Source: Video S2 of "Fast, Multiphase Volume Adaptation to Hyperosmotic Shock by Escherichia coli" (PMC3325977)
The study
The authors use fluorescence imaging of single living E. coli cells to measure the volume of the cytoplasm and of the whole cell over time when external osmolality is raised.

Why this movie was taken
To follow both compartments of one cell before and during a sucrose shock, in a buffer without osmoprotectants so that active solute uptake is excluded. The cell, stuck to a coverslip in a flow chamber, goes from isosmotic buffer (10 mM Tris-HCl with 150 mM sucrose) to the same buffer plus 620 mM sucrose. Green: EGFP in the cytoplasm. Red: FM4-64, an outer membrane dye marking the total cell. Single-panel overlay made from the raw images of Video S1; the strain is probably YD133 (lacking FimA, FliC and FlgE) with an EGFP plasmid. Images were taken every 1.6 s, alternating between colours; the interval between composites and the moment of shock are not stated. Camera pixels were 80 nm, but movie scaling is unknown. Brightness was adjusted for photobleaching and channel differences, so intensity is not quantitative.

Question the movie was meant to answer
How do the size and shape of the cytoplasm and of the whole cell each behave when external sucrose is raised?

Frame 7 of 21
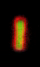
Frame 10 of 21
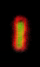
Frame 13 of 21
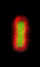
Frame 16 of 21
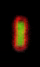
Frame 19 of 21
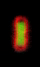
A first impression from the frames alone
Late polar plasmolysis is a change of shape at nearly constant cytoplasmic volume. Seen: after frame 7 the EGFP rod shortens further while widening slightly, and polar spaces open in an envelope of nearly constant length. Earlier estimates found volume about constant. Inference: growing polar periplasm here does not mean continued water loss. The side wall moves out, the inner membrane stays near it, and a fixed volume must become shorter and fatter. Plasmolysis spaces therefore cannot be read simply as water lost over time.

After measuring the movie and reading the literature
Shocked bacterium's interior reshapes rather than keeps shrinking
In the one cell filmed, after the first seconds of water loss in strong sugar the bacterium's interior becomes shorter and fatter at roughly constant volume while gaps open at the cell ends, as the source paper itself already reports.

When an E. coli cell meets strong sucrose, its cytoplasm loses water within seconds. The question is whether the gaps that later open at the poles mean that it goes on losing water. The reader said no: the cytoplasm changes shape at almost fixed volume. These files hold one cell and one shock, so there is no independent repeat, no depth measurement and no control solute.

Within that limit the observation holds (1 of 1 cell). In the composite the EGFP rod shortens from 27.5 to 22.6 pixels between frames 7 and 21 while the red outline keeps its length. Width in that file is unreliable, since it follows the brightness of each frame. Video S1 holds the raw frames of the same cell. There, width falls at the shock and then climbs smoothly at three thresholds. A blurred-cylinder fit gives a 23% fall in length and a 24% rise in width. Letting the blur vary freely leaves it without trend and keeps the widening, so drifting focus is unlikely. The red envelope widens by 28% and lengthens by about 7%, so its length is only roughly constant.

The volume does not fall in step with length, but no measure is perfectly flat. The fits rise, from about 0.65-0.70 to 0.76-0.79 of the starting volume. Area to the power 1.5, the paper's conversion, falls from 0.76 to 0.67. That conversion also falls by 19% on simulated rods of constant volume that shorten and fatten, whereas the fit stays flat. Spherocylinder arithmetic lies between, from -5 to +9%. Roughly constant volume is the fair statement. Flattening on the glass cannot be excluded.

The source paper already reports this. Outer radius rises without significant length change; cytoplasmic radius rises while length falls; cytoplasmic volume remains 'roughly constant'; separation is mainly at the poles. Figure 1 shows the series and plots length, radius and volume for both compartments. Figures S1 and S2 show volume recovery only. The authors propose that sucrose enters the periplasm, which fits the widening envelope but was not tested here. Their 2013 sequel could not be opened.

What remains is a methodological remark: the paper's slight decrease in this phase may come from its fixed-shape conversion, and a small rise fits the frames as well. The finding is real for this cell, correctly read and already in print, so its interest as a discovery is low.

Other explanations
1. Continued water loss in step with shortening (about 5%). For: area^1.5 falls 12% and the paper's green trace falls slightly. Against: length falls 23% while width rises; all shape-aware fits rise; area^1.5 falls 19% even on simulated rods of constant volume.
2. Width gain from focus, bleaching or display scaling (about 5%). For: composite width follows brightness. Against: raw width rises smoothly at 30, 50 and 70% thresholds; free-blur fits find no trend in blur and the same widening.
3. Real partial re-swelling of the cytoplasm by about 12-20% (about 25%, compatible with the main account). For: fits; paper's inset read by eye gives x1.10-1.15. Against: assumes a round section; simple spherocylinder arithmetic gives x1.01-1.09, and x0.95 on 30% sizes; residuals grow with time; no osmoprotectants.
4. Flattening on the glass rather than round widening (about 20%). Constant volume with the fitted lateral changes needs depth to change only about +5%. Untestable in one focal plane.

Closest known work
PMC3325977 (source; opened): nearest, states and plots this result for this cell; it differs only in its area conversion, which gives a slight fall. What is left as new is only the remark about that conversion.
PMC3686340 (Pilizota & Shaevitz 2013, Biophys J): found in a reference list, could not be opened; by title a direct sequel, contents untested.
PMC4213672 (Pilizota & Shaevitz 2014): not in the open collection.
PMC8418109 (passages opened): hyperosmotic plasmolysis and length contraction in E. coli; envelope length and stiffness, not cytoplasmic shape at fixed volume.
PMC6482933 (passages opened): crowding against cytoplasmic volume over hours; no polar spaces.
PMC8386018 (abstract only): tip plasmolysis in mlaE/nlpI mutants; similar site, different cause.

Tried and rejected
Composite width at half maximum: coarse (2-pixel colour blocks, brightness rescaled by frame). Red ridge-to-ridge length: the peak finder failed at the poles, so only the outer contour is used. Single-Gaussian blur: residuals 6-9 grey levels; core plus halo does better (about 6; 4-6 with free blur). Residuals grow late, so no model fits the plasmolysed ends perfectly. Integrated EGFP as volume: total is conserved, so it does not separate rivals. Fitted amplitude is not independent evidence of dilution, since it follows from fitted volume and conserved total.

